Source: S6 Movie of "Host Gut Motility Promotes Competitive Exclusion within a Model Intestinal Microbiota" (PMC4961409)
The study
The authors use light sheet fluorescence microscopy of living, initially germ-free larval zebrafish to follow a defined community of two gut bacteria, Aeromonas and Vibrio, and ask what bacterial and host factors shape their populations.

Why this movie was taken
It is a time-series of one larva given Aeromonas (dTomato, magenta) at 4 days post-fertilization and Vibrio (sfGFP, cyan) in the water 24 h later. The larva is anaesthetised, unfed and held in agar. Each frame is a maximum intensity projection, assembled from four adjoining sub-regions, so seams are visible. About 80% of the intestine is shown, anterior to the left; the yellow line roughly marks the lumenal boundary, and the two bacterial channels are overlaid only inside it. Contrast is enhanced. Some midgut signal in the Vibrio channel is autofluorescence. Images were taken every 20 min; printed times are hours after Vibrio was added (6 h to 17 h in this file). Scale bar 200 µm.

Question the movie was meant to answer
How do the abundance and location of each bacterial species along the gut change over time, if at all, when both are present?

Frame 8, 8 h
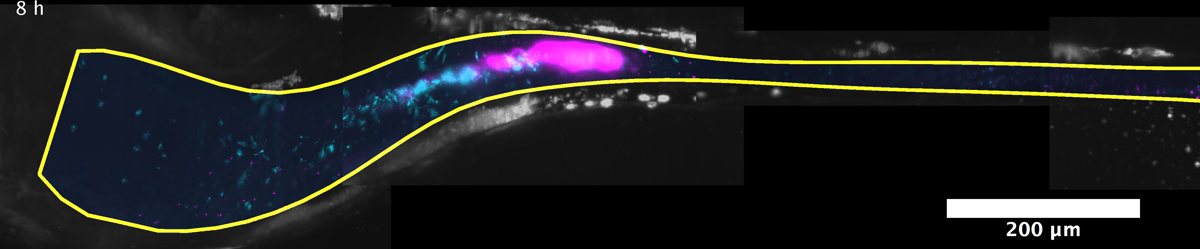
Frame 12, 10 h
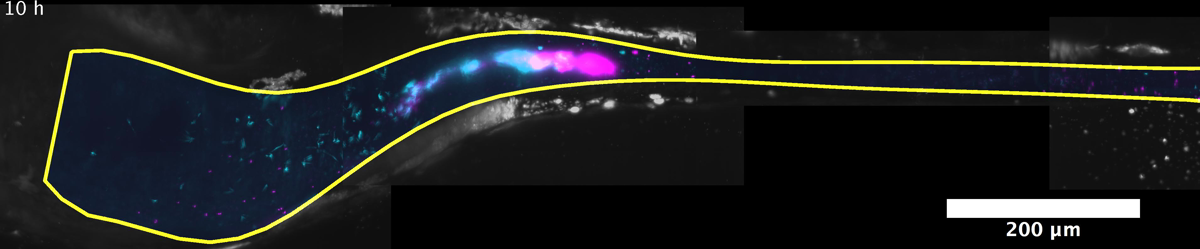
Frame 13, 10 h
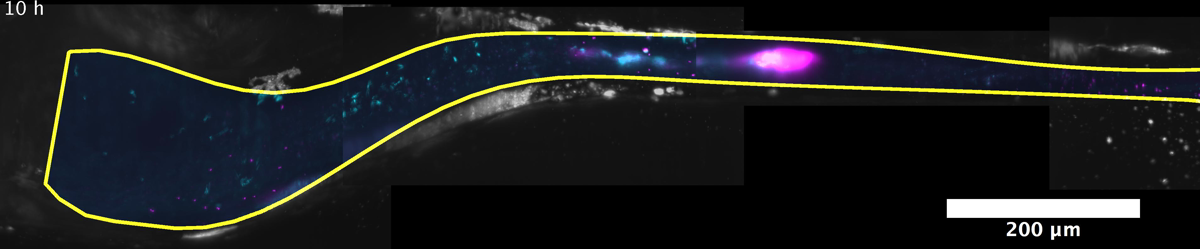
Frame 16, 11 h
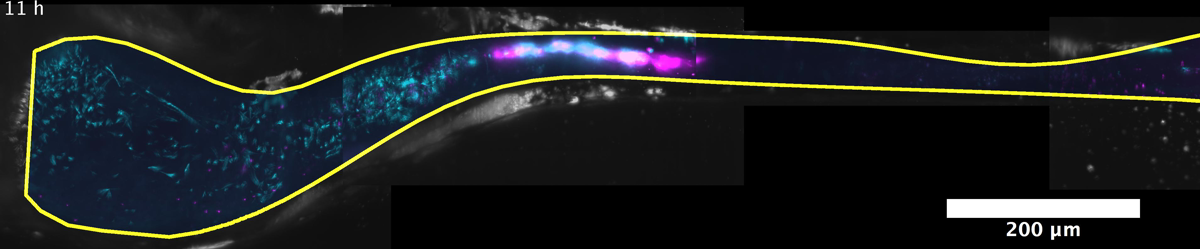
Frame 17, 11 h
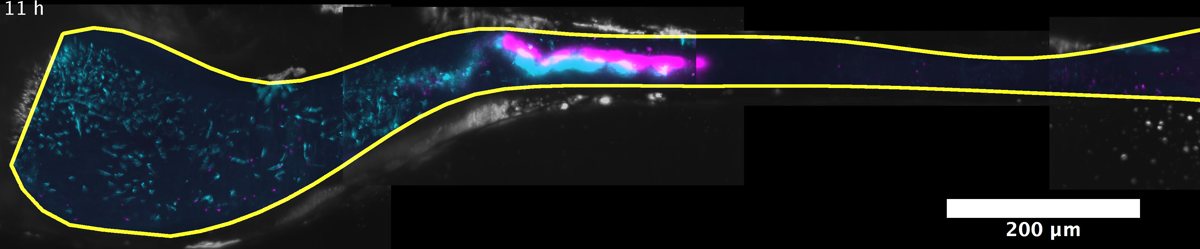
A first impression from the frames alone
Cell-sized bright bodies outside the gut appear to move independently along its ventral side, and late ones reach the lumen outline. Seen: in the close-ups, discrete round bodies, very roughly 10 µm across, appear beside the granular tissue from frame 7. Over later hours one or more lie progressively further anterior. In frames 28-32 one body stays nearly fixed while one or two others shift anteriorly, so drift of the whole tissue does not explain it. A bright body signalling in both channels sits on the ventral outline in frame 26. Another nears the outline in frame 32, and a round Vibrio-channel body lies just inside it in frame 33. Inference: these could be motile host cells, such as phagocytes, that are autofluorescent or carry bacterial fluorescence, responding as Vibrio blooms. Pigment cells, detached tissue or different bodies entering the projection could also explain it. Identity across 20 min gaps is not proven, and the notes do not discuss these bodies.

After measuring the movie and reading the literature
Bright bodies beside gut, perhaps shrinking yolk remnants
In one young zebrafish, round glowing bodies under the gut sometimes shift relative to one another between images, but they are most plentiful at the start and dwindle as the second bacterium grows, so they look more like the last yolk breaking up than immune cells gathering, though what they are was not tested.

The identity of these bodies cannot be tested here: there is no cell or yolk marker, no raw stack, and none of the four other movies opened is a long series of this region. What follows concerns one larva.

A bright granular band lies beneath the gut behind the bulb and breaks up posteriorly into round bodies about 8 µm across. The first reader was right that some shift independently. In frames 27-32 the front-most body or pair goes from x=535 to 511 while a dim neighbour stays at 545-553 and landmarks hold at 651-657 and 692-694.5; 3 of 5 steps exceed 5 px anteriorly relative to that neighbour. Whole-tissue drift does not explain this group, although identity over 20 min is inferred.

Three parts of the observation do not hold. The bodies are not new at frame 7: detections are 9-10 in frames 1-3 and 3-4 in frames 27-33. There is no established anterior march: one detector gave 39 anterior and 16 posterior steps of 118, a second gave 25 and 23 of 136, and the largest body moves posteriorly late. Reaching the lumen is not shown: the frame 26 body on the outline is bright in both channels, the frame 33 body inside is cyan only and unlinked, and no body was followed across. The outline is approximate and the image is a projection.

Dwindling while Vibrio grows argues against recruitment by the bloom. Residual yolk is my best guess: the larva is unfed at about the age when yolk is exhausted, and the same laboratory names yolk among the autofluorescent tissues it renders grey. Evidence against it is real. Loss is not cleanly posterior-first, with x 500-540 falling from 543 to 3 bright pixels while x 580-620 keeps 81 of 134, and fixed dorsal pigment falls from 669 to 210, so fading contributes. Yolk also does not directly predict the frame 27-32 shifts. Phagocytes, perhaps carrying yolk debris, remain possible.

The paper's Fig 3A shows this fish and the bodies, unlabelled; the passages read do not discuss them. Other figures viewed do not address them. The nearest paper opened, PMC7112236, follows labelled migrating gut-associated cells, mostly macrophages, in Vibrio-colonised larvae. Little is left as new beyond an unlabelled example. Two-channel stacks with a macrophage label and a germ-free larva of the same age would decide.

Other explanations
1) Phagocytes, perhaps carrying autofluorescent yolk debris: about 28%. For: cell-like size, f27-32 shift of up to about 14 px per 20 min beside a near-still neighbour, lobed bodies, migrating gut-associated cells in labelled larvae (PMC7112236). Against: no marker, no protrusions seen, no consistent direction (25 anterior, 23 posterior).
2) Recruitment by the Vibrio bloom with entry to the lumen: about 3%. Against: detections fall from 9-10 to 3-4; 0 bodies followed across the outline; f33 body is cyan only and could be Vibrio.
3) Pigment cells or ventral skin: about 15%. For: skin is listed as autofluorescent, and dorsal pigment fades in parallel. Against: fixed cells should not shift relative to neighbours.
4) Gut contraction sampled at random phase: about 4% alone. Period about 25-35 s (S4 Fig). Against: landmarks stay within a few px in x; local contraction between them is not excluded.

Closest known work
Nearest: PMC7112236 (opened). Same: lab, Vibrio, light-sheet projections over time, migrating gut-associated cells (S8 Mov; 93% of tnfa+ cells on the foregut were macrophages, 18 cells from 3 animals), yolk named as autofluorescent. Differs: labelled cells, Vibrio alone at 24 h. What is left as new: only an unlabelled record, in one fish, of ventral bright bodies shifting and dwindling.
PMC5701920 (opened): yolk absorbed by 5 dpf. Differs: review, no fragments imaged.
PMC6235235 (opened): labelled neutrophils near the 5 dpf gut. Differs: single scans.
Searches 13, 27, 33, 34 found no direct match in titles or abstracts.

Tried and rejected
Anterior bias: present with the first detector, absent with the second; dropped. Posterior-first retreat as evidence for yolk: only partly held by position bin. Decline as resorption alone: dorsal pigment fades too. Phase correlation gave jumps of up to 101 px and was replaced by landmarks. The gap-linking comparison and shuffled-order null support some persistence but not individual identity.

